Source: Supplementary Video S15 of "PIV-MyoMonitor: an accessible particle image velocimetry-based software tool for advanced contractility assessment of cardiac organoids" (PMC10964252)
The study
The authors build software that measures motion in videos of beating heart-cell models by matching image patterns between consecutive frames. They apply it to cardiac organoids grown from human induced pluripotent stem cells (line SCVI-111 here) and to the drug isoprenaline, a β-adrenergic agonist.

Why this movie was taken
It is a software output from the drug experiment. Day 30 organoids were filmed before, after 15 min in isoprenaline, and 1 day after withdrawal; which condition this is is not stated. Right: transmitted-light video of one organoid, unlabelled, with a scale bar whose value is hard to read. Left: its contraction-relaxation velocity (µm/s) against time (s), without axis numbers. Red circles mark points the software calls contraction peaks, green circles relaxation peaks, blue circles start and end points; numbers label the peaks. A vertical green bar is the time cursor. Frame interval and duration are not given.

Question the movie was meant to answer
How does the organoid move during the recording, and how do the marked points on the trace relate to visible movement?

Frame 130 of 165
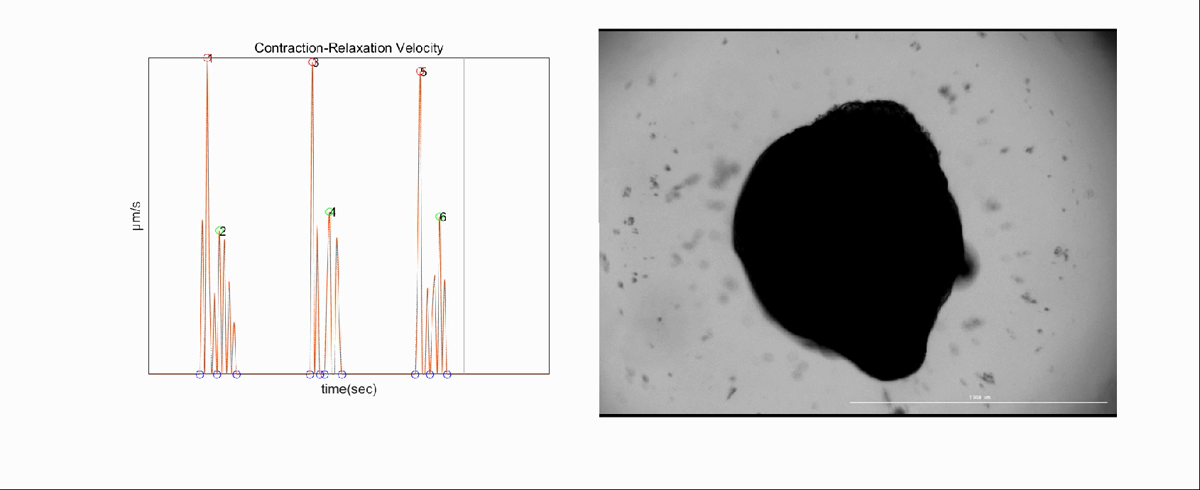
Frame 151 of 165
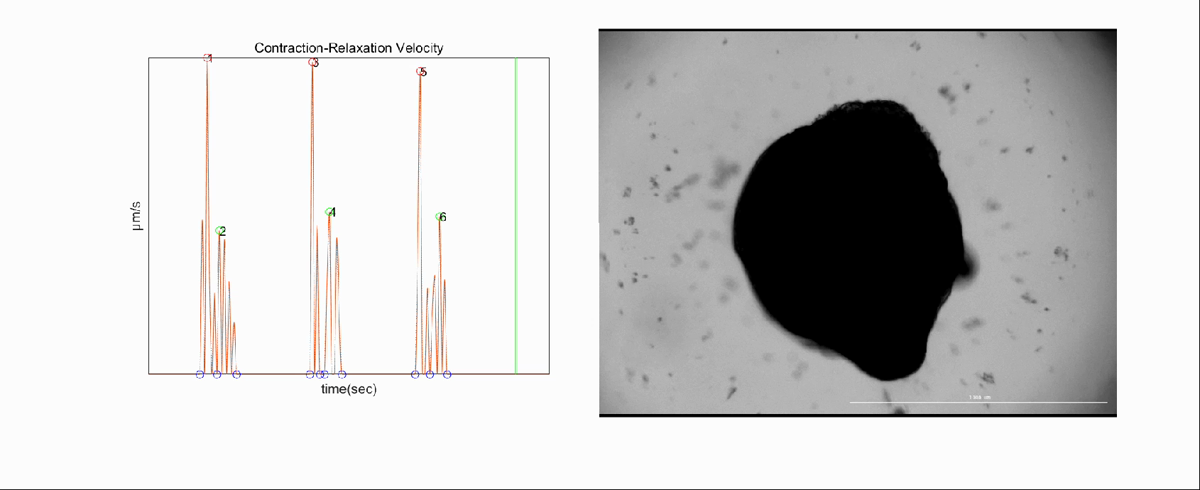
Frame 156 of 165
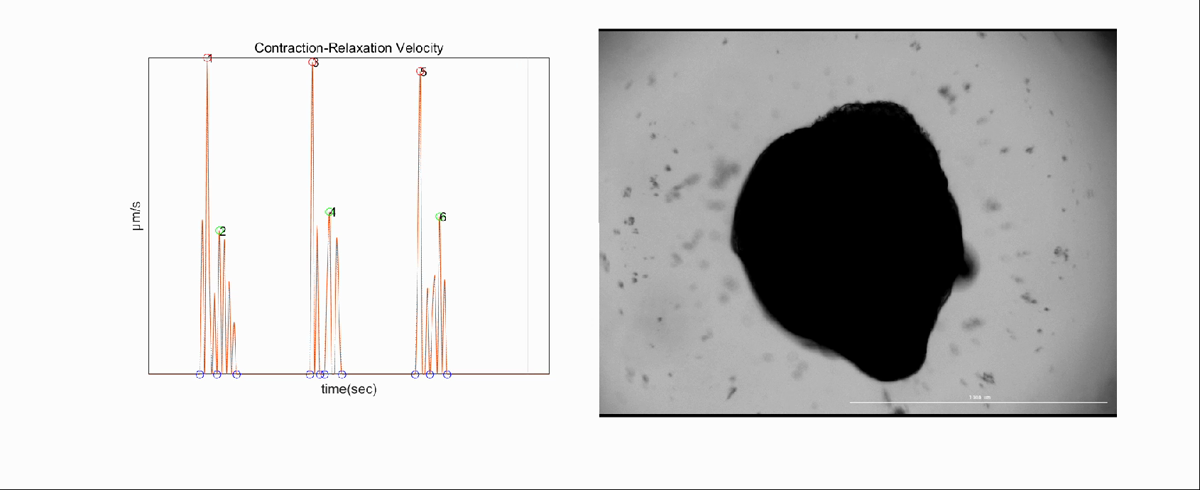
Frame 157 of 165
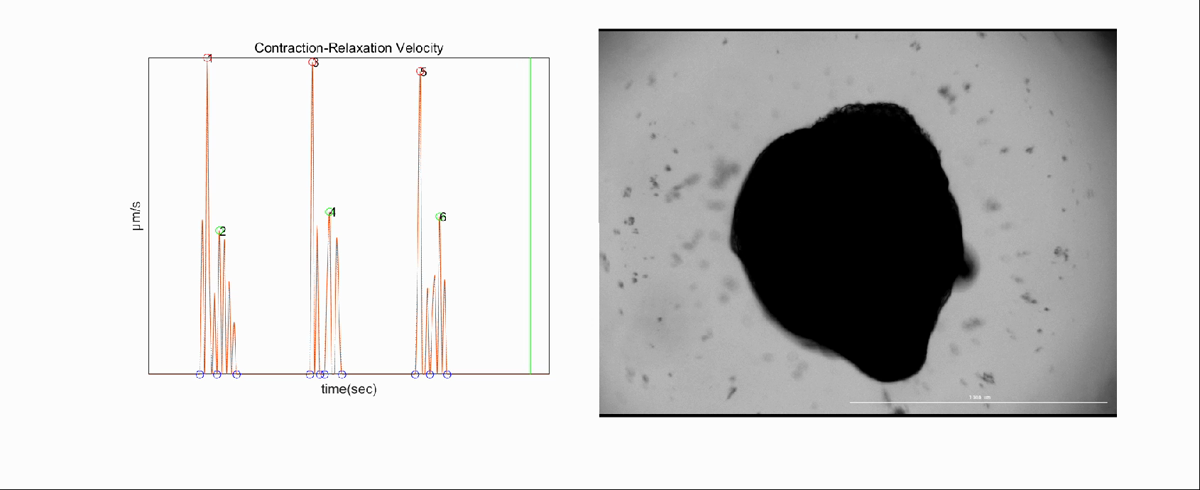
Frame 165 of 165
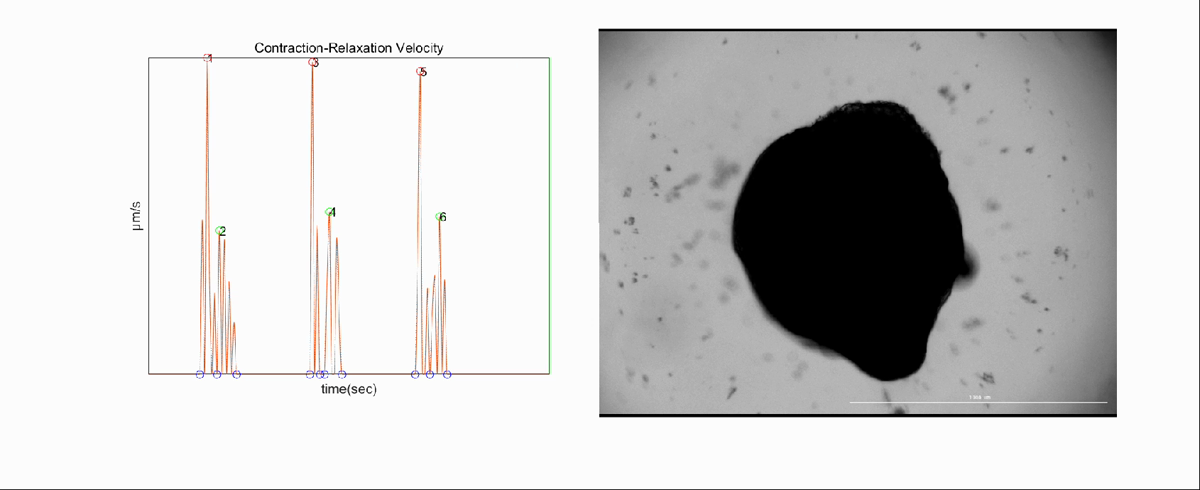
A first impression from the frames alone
A full fourth contraction occurs while the velocity trace reads zero. Seen in frames: the rim drops, the flank pushes out into its translucent corner at 156-160, and recoil is partial by 165, yet the plotted line stays on baseline with no marks. The squeeze starts about 44 frames after the third and reaches the same rim depth, so the pacemaker has not failed. Inference: the software zeroes or discards a beat whose relaxation is not complete before the recording ends. A flat line therefore does not prove rest. Beat rate counted from marked peaks over the whole duration would be too low (three beats instead of four), which matters most for short recordings compared before and after a rate-changing drug.

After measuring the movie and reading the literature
A real fourth beat is missing from the trace
The heart organoid beats a fourth time just before the clip ends, but the plotted speed stays at zero there, probably because a beat cut off by the end of the clip was removed when the trace was cleaned up; the published beat rates fit spacing between beats and so appear unaffected.

The cause could not be tested directly: the raw output, the code and longer recordings were out of reach. What is seen is firm; why it happens is inferred.

The organoid in S15 contracts four times and the trace draws three. In the last ten frames all twelve sectors of its margin repeat the earlier deformation: the upper rim drops 2.23 px (2.23-2.29 before) and the left flank moves out 1.45 px (1.37-1.45 before). My PIV on the displayed frames gives a peak speed 83-93% of the other beats, 43 frames after the third, against almost nothing at rest. Of 29 clear movement steps, 23 are drawn and 6 are not, and all 6 belong to the fourth beat. Steps at 0.14 of maximum are drawn while one at 0.83 is not, so a plain threshold fails. The cursor reaches the axis end with the last frame, so the trace is not misaligned.

The final curve is an edited curve: the paper describes threshold denoising and interactive deletion, and small peaks in Video4 are flat in its finished version, Video7. A beat without a visible end cannot receive an end mark, so removal is the natural reading. Two of two recordings with a beat cut by the end draw zero there (S15, Video14), and the one recording whose last beat finishes keeps it. Against a pure truncation rule, Video14 also loses six weak movements in mid-clip (0.10-0.23 of maximum), so editing has other reasons too. Two of two is a small count, and automatic removal cannot be told from an operator's choice. Fig 5C's isoprenaline and withdrawal panels end flat where another beat is due, but their videos were not seen.

The feared bias is not supported. Fig 1G defines rate as an interval, the Fig 3 monolayer has one fewer rate point than velocity points, and for the three recordings in Fig 5C spacing predicts about 20.6, 56.5 and 20.6 beats per minute, near plotted points, whereas counting marks predicts about 16.5, 50 and 17, where there are none. These are by-eye readings. S15 matches the 'before treatment' panel.

I opened all five figures and Table S1; the paper plots the flat end without comment. None of the passages read in five related software papers describes this. What is left is a caution for this tool: a flat end does not prove rest. It is an analysis artefact of an ordinary kind, with little biological interest.

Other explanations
1. Operator deleted or deselected the beat for another reason (or as noise), not because it was cut: about 18%. For: deletion is interactive, and Video14 shows 6 weaker mid-clip movements also removed. Against: no full contraction inside a clip was found removed in S15 or Video14; the strong undrawn steps all lie at clip ends.
2. The authors' PIV gave near zero there: about 5%. For: raw output not available. Against: PIV on the displayed frames sees the beat at 0.83 of maximum.
3. Simple speed threshold: about 3%. Against: steps of 0.14 are drawn while 0.83 is not.
4. Trace and video misaligned or of different length: about 2%. Against: linear cursor to the axis end, beats 1-3 aligned.
5. Drift or compression refresh mistaken for a beat: under 1%. Against: same 12-sector signature and partial recoil.

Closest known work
Nearest is the source, PMC10964252 (opened): same trace and same editing steps; what is left as new is only that, in this output, a full-size beat at the clip end is drawn as zero without comment.
PMC6805901 MYOCYTER (opened, keyword passages): software losing contractions through static thresholds or low frame rate; same theme, different cause.
PMC9026474 Spiky (opened, keywords): detection settings must be validated by the user; nothing on truncated beats.
PMC5805275 MUSCLEMOTION (opened): no match for my keywords.
PMC10799933 (opened, keywords) and PMC6485312 SarcTrack (opened, keywords): passages returned do not address truncated beats.
Keyword reading is not a full reading. Leaving out incomplete first or last cycles is ordinary practice (established knowledge, no paper cited).

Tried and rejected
Whole-image frame difference: dominated by compression refreshes. Silhouette area: rises in each beat, so not a measure of shortening. Correlation of own PIV with drawn height over beats 1-3 was only 0.59, because column sampling smeared the spikes; used for presence and timing only. A 'truncation is the only reason for zeroing' version was rejected: Video14 has 6 weak mid-clip steps undrawn. In a check Video14 frame 38 (0.301 px/frame) looked undrawn; with a one-frame tolerance it counts as drawn, so it is ambiguous. My a check figure of the smallest drawn step is replaced by a check. Edge displacement moves in two-frame steps within beats, perhaps from duplicated frames; not pursued.

